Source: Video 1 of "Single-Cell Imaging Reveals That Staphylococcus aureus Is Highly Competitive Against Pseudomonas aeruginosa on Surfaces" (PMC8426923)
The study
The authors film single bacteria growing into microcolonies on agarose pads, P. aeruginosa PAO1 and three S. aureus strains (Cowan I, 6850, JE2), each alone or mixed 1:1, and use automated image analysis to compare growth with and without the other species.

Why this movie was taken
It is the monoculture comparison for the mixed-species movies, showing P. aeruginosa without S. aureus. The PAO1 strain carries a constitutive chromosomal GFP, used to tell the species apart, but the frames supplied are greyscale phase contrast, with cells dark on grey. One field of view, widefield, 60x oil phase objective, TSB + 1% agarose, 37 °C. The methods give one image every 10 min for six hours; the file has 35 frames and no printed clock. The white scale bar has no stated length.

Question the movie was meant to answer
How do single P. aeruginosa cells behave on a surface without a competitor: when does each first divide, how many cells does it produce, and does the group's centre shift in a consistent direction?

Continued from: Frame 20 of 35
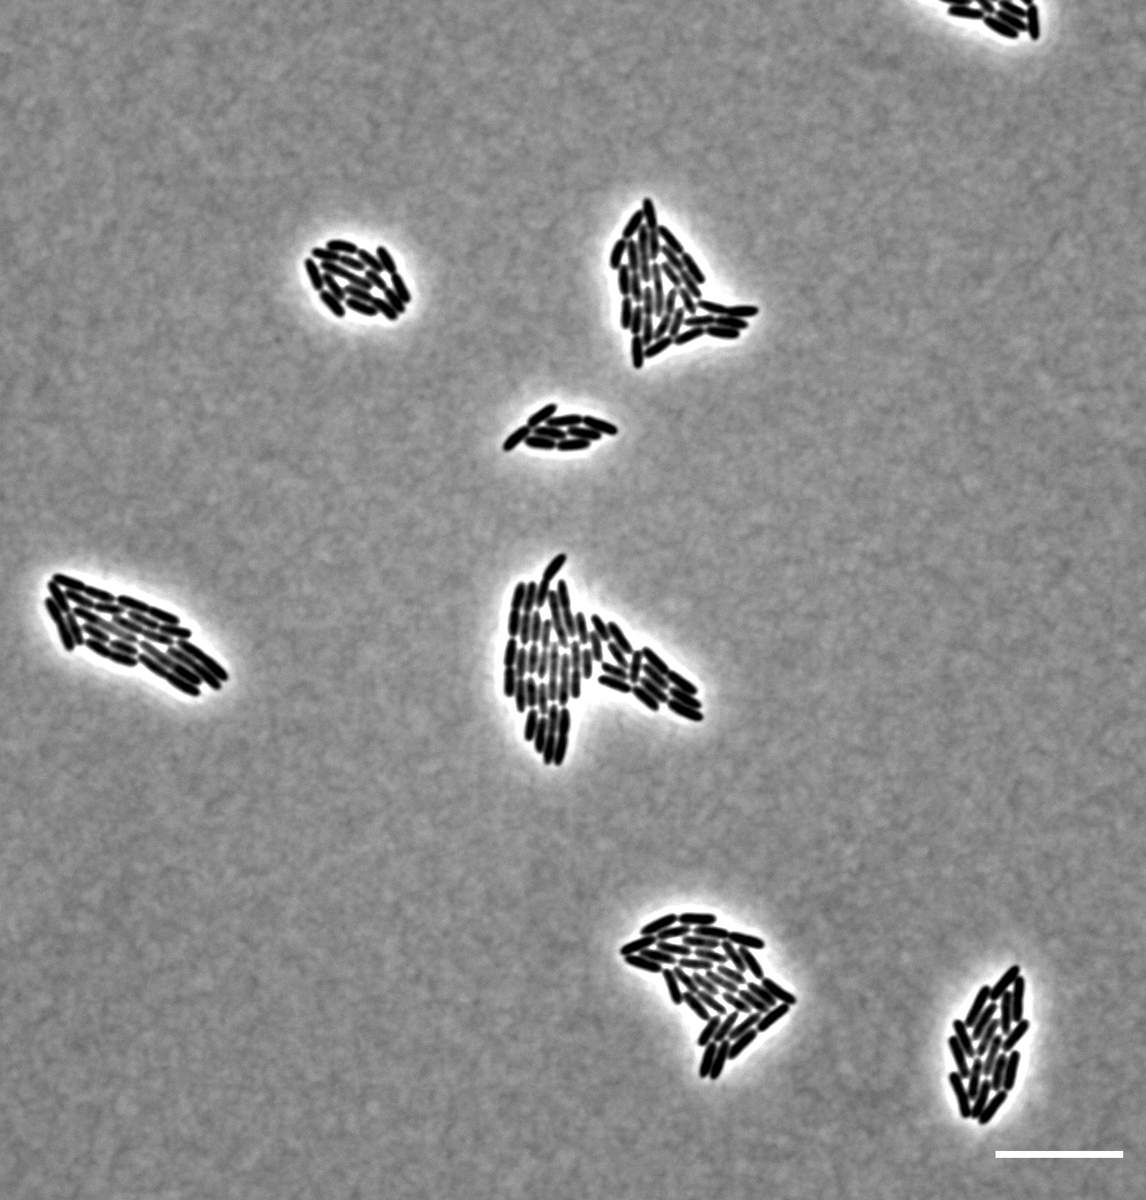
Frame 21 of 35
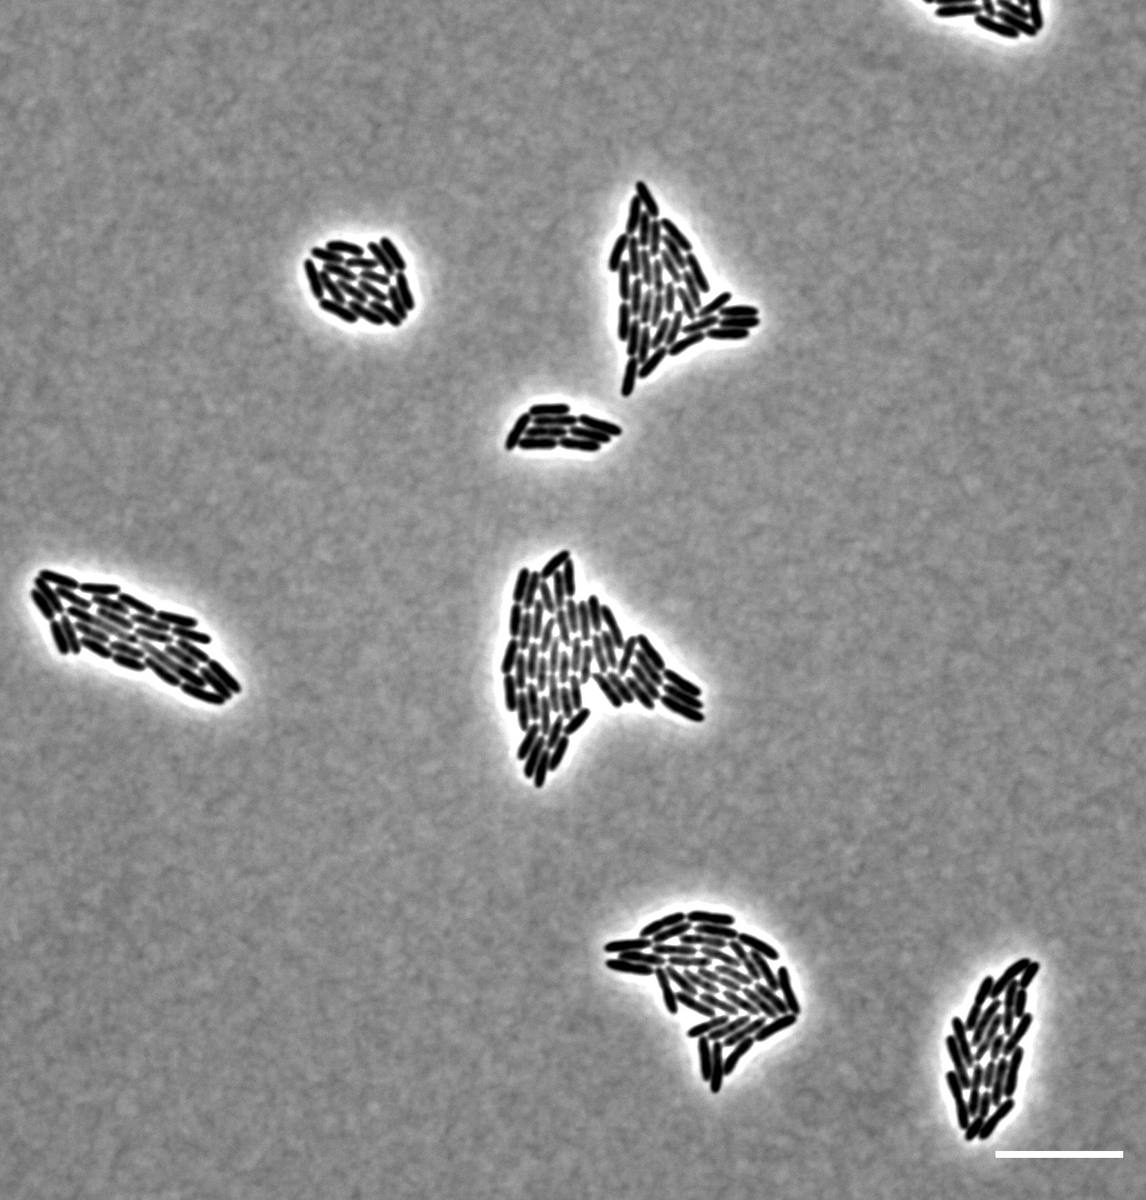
The clones are absorbing 10 minutes of elongation by sliding, turning and extending at their ends. The late clone shows elongation without a new division: it stays at about eight cells, which have lengthened. Its outlying oblique cell has swung parallel to the others, so the group thickens while its overall length barely changes.

At the contact between the central clone and its neighbour, the neighbour's inner cells rotate toward the central columns and the front tightens, but its far tip hardly moves. Growth there is probably taken up by reorientation. The central clone's protruding top cell barely advances as the columns grow up beside it, while its lower end pushes farther down and splays.

The upper-middle, leftmost and lower-right clones lengthen at both ends, so the leftmost clone's earlier outward bias has weakened. Such opposed extension favours growth pressure over directed crawling, though pili could assist individual turns. No cell leaves, but the upper-middle clone's lower tip now approaches the late clone.

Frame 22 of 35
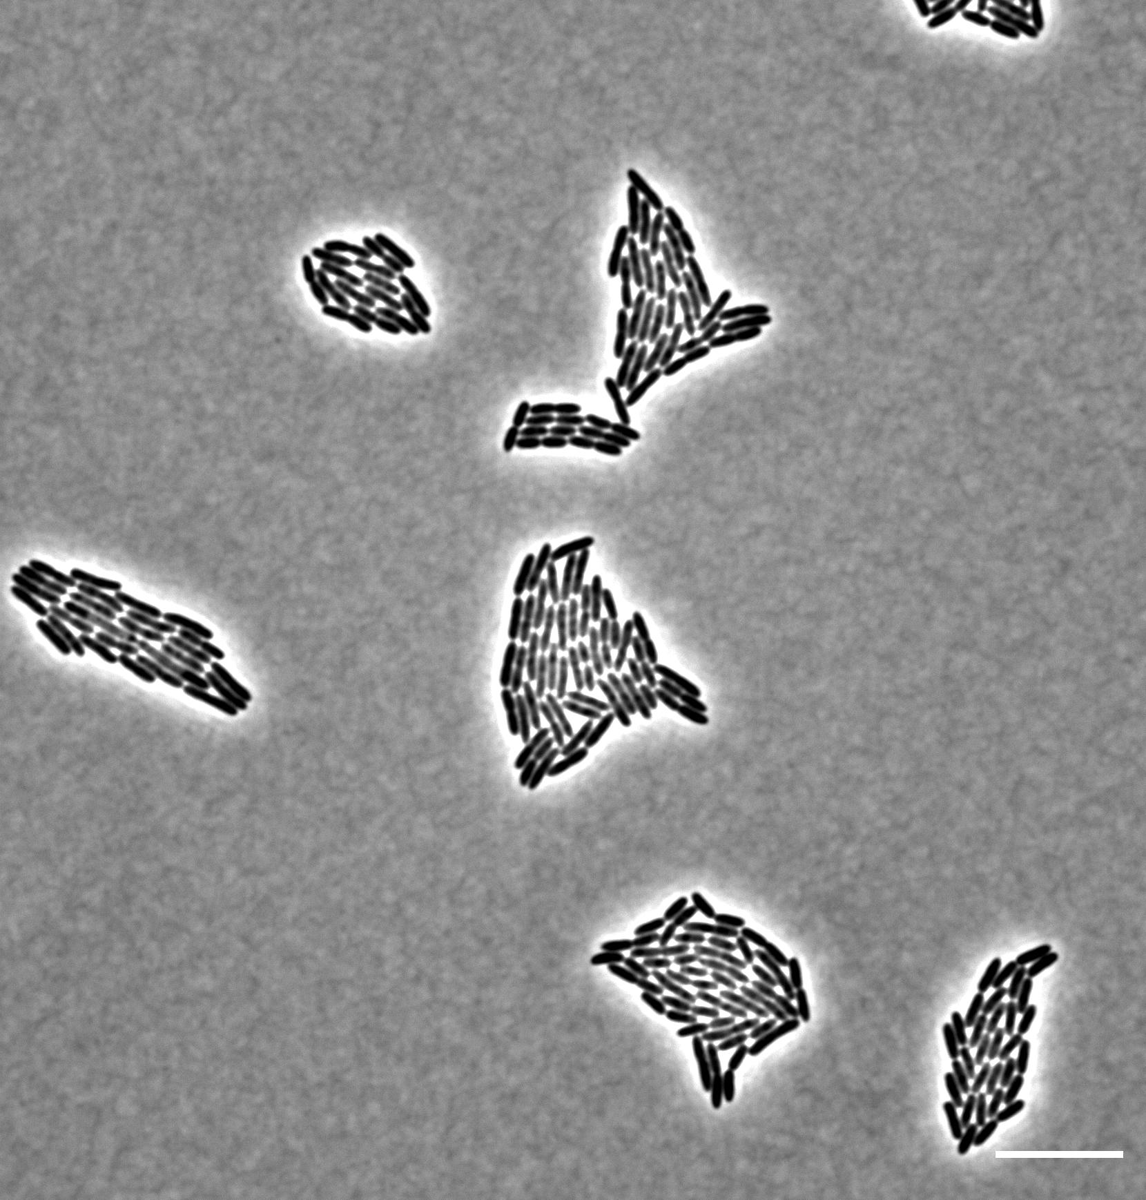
The late clone completes another nearly synchronous round: its roughly eight long cells become about sixteen, although phase contrast cannot tell whether every septum has fully separated. Its previous round finished about 30 min ago, close to the field's present area doubling time, so its smaller size reflects a late start rather than slow growth. Daughters mostly stay in line, and the left oblique cell has divided across the ends of the files.

The upper-middle clone now meets the late clone through one cell, probably its former tip cell, displaced downward and tilted across the gap. Growth behind it could have pushed it, but a pilus pull remains possible.

Below, the central clone and its neighbour nearly fill the notch between them with turned cells, trapping small gaps, while their lower and right tips barely advance. The central clone's protruding top cell swings across the column ends. The leftmost clone extends at both ends again, more to the left, and the field still shows no common drift.

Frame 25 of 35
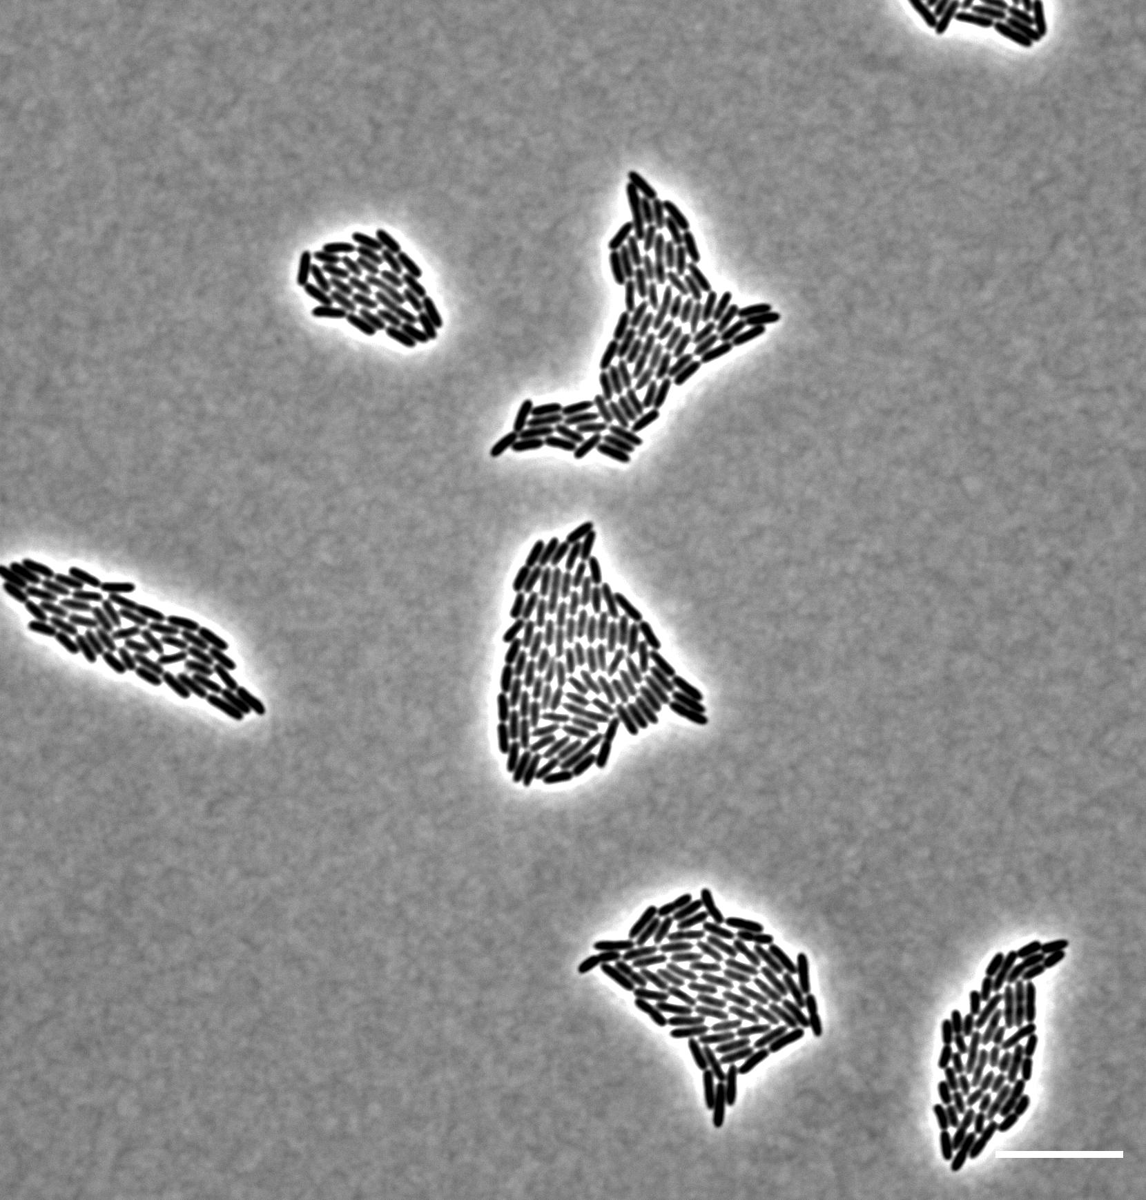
Growth now almost stops across the whole field. The clones had been enlarging by about 25% every 10 min; over these 30 min, time for nearly a full doubling, they gain only some 17%. Most of that comes in the first 10 min, and the last two steps add just 2–3% each. Cells are visibly shorter than before, so many divided without regaining their length; in *E. coli* and *Salmonella*, cell volume likewise falls on the way to stationary phase [PMC13018629]. Small and large clones slow together, arguing against crowding within a clone. In the study's mixed movies, *P. aeruginosa* clones stall about as early, whereas beside the JE2 strain the *S. aureus*-rich groups keep spreading. Oxygen running short is a plausible cause, but phase contrast cannot identify it.

Before the slowdown, the single-cell bridge between the upper-middle and late clones became a broad junction as cells packed into the late clone's near end. At its far end, a cell swung outward obliquely. The central clone and its neighbour rounded off their lower edge and filled their gaps. Outer tips barely advance, and no cell leaves, so directed crawling remains unsupported.

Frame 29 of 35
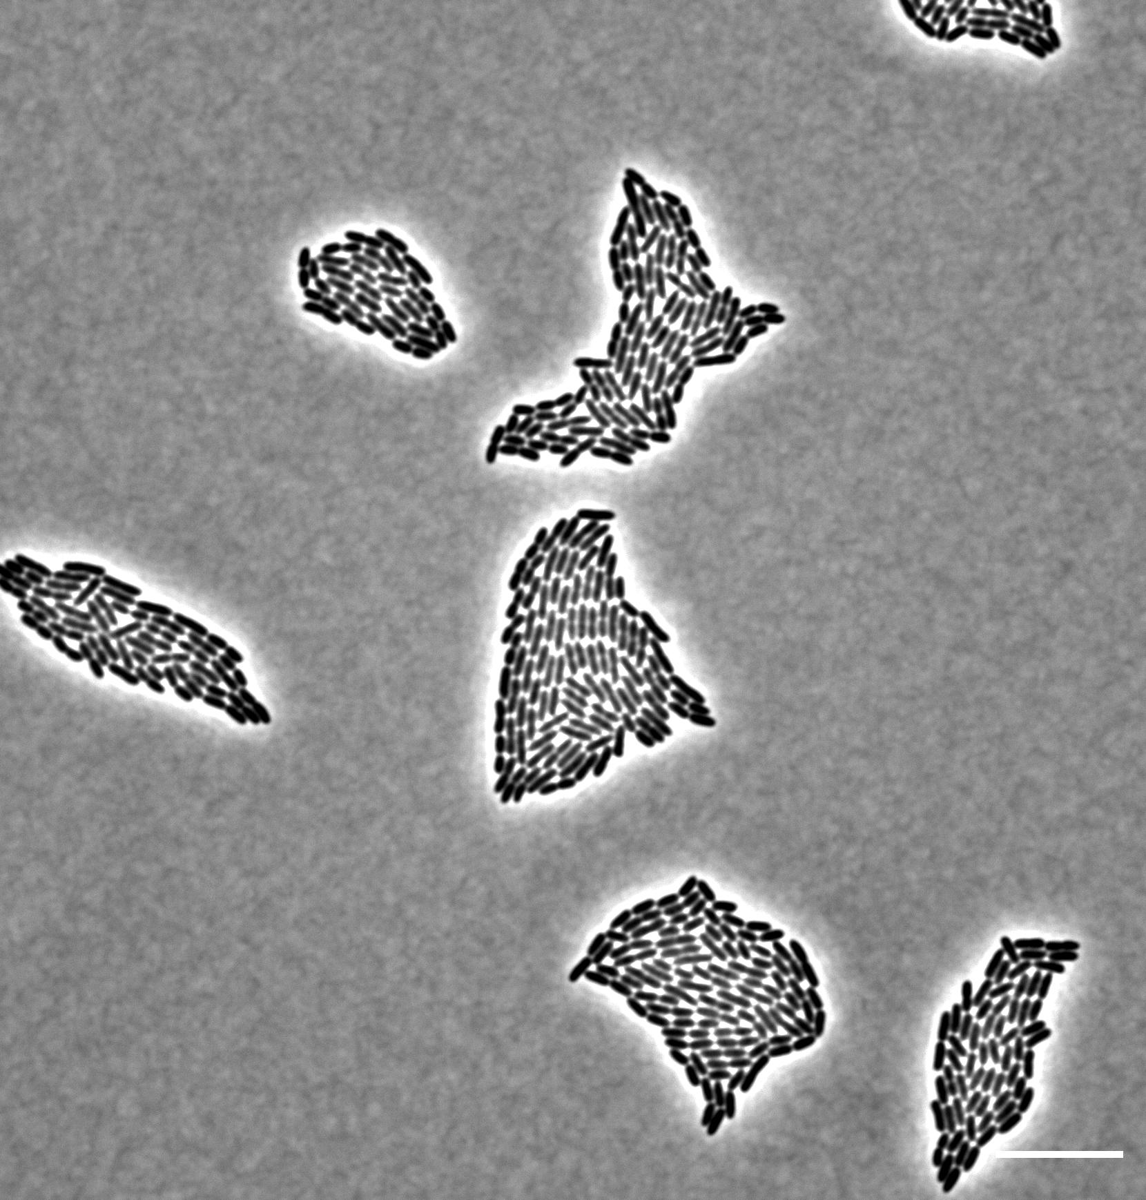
Growth partly recovers: expansion per 10 min climbs from about 3% to nearly 7%, still only about a quarter of the earlier rate. Over about 40 min, a little more than one doubling time earlier, the clones enlarge by roughly 20%. The isolated upper-left clone follows the same course, so the limit and its easing probably act across the whole field; cells adjusting to scarcer oxygen or switching nutrients are guesses this movie cannot test. Division outpaces elongation: the upper-left clone goes from about 35 to 56 cells, so mean cell size falls by about a quarter. In the late clone, long rods split during the second half of the interval. This supports reductive division, with cells finishing rounds already under way while making less new envelope.

Even slow growth still rearranges cells. At the junction of the upper-middle and late clones, a block of parallel cells tilts and pushes one cell out sideways, while the late clone's far end cell pivots. The central clone's top cell turns crosswise over its column ends as the clone extends both up and down, narrowing the gap above without closing it. Pressure from growth suffices to explain this; no cell leaves, and no shared drift appears.

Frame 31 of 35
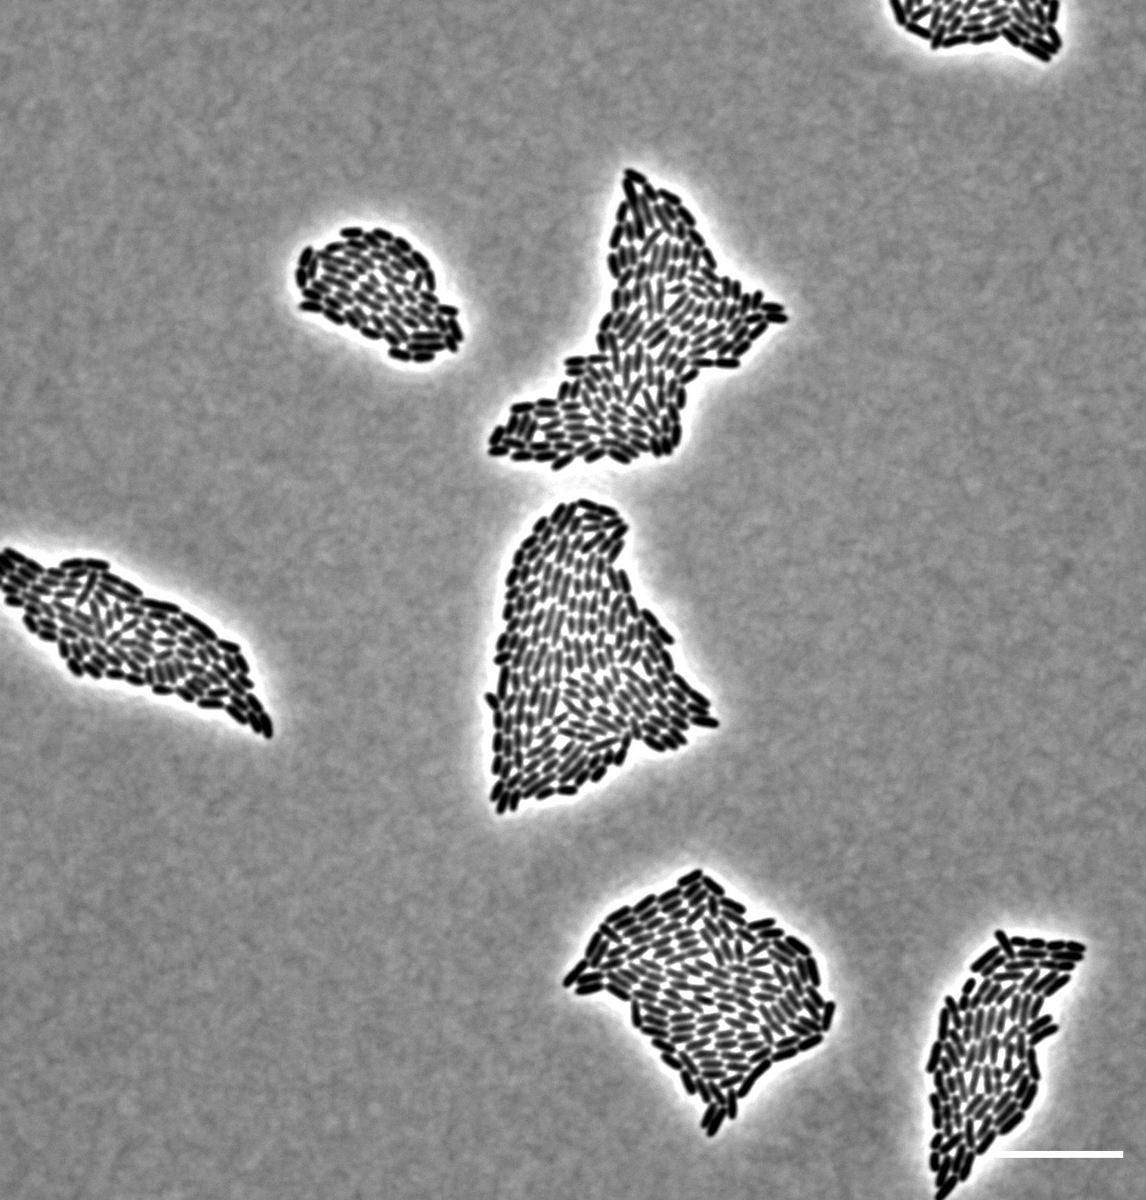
The cells keep elongating and dividing slowly, and the packed clones take up this growth by folding at their ends and edges. Over about 20 min the clones enlarge by about 12%, so they hold the pace of some 6% per 10 min to which they had recovered, and new short pairs appear, such as the former single rod beneath the upper-middle clone's side arm.

The isolated upper-left clone's tapered lower end widens as cells turn across it, so neighbour contact is not required. In the central clone, cells under the crosswise top cell tilt into a hooked cap while the clone extends both up and down. A cell also squeezes out of its left edge, probably a file buckling under end-on load. In the late clone, a few inner cells turn crosswise, and the previously expelled cell now has a parallel partner, partly filling the notch.

The larger turns come in the second 10 min, consistent with pressure building until packing yields, though pili cannot be excluded. The central clone narrows the gap above it without contact; no cell leaves, and opposed extensions still argue against directed drift.

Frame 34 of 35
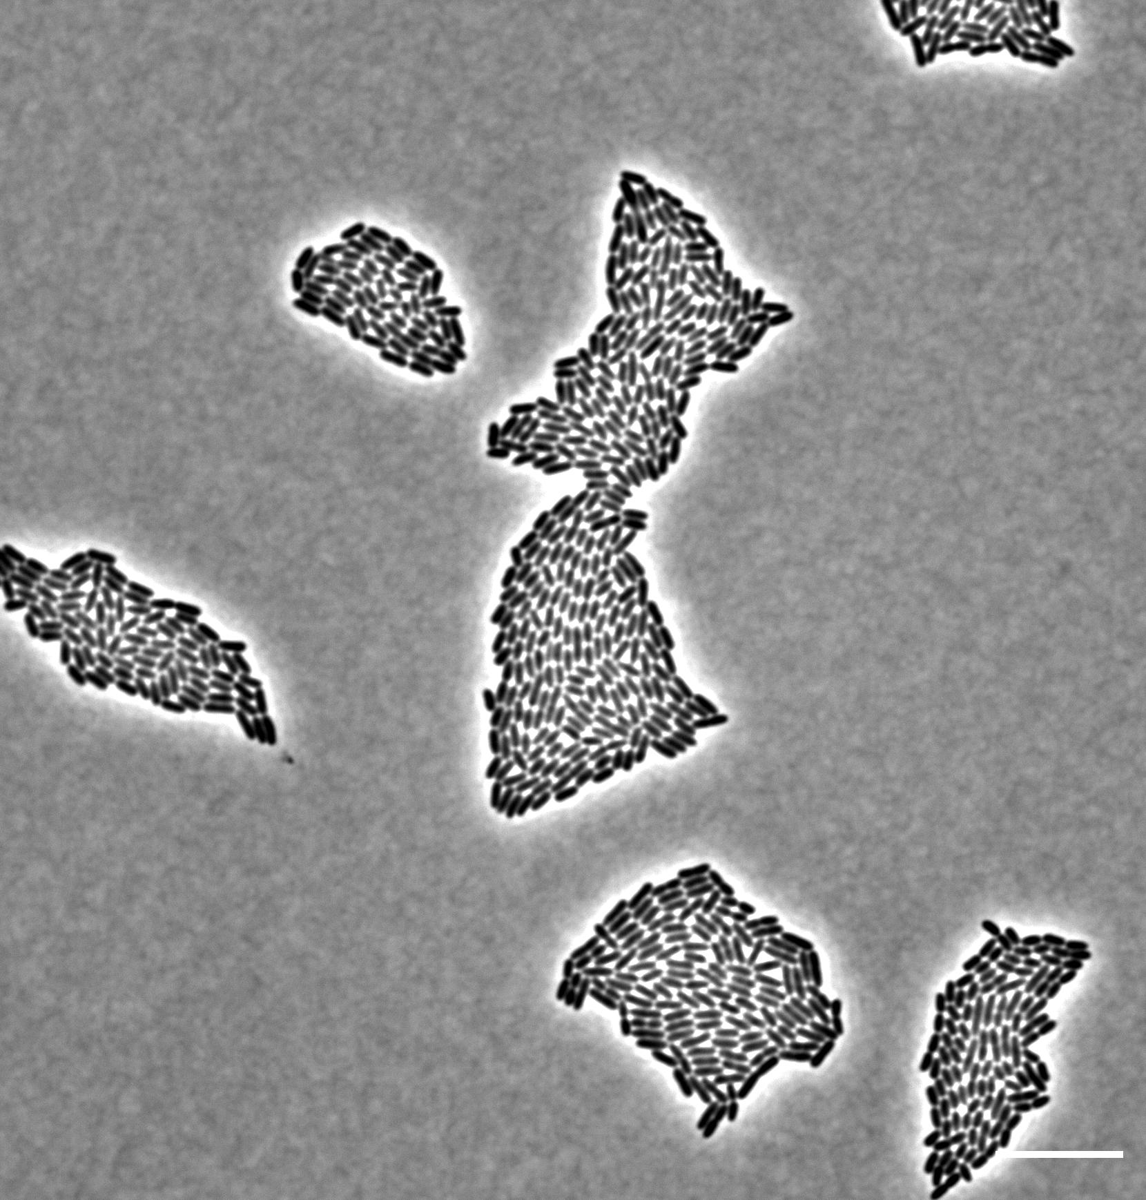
Slow growth has now joined four founder lineages: the central clone, already merged with its right-hand neighbour, reaches the body formed by the upper-middle and late clones. In the first 10 min the central clone's hooked cap rises into a peak while the facing edge hardly moves. By the next frame short crosswise cells bridge the gap, and 10 min later cells from the late clone's lower flank have fanned down into a junction several cells wide. The bridging cells' parents are unclear. Files pushing outward through weak edges could explain this, though a pilus pull remains possible at so short a range.

Elsewhere, the upper-left clone's crosswise end cells realign and smooth its tail, so packing can relax as well as buckle. The lower-right clone pushes a small bulge from its concave flank, and the leftmost clone's narrow tip broadens. Expansion slackens again, from about 6% to 3% per 10 min, and no cell visibly leaves. The meeting of opposed edges again fits growth rather than a shared direction of crawling.

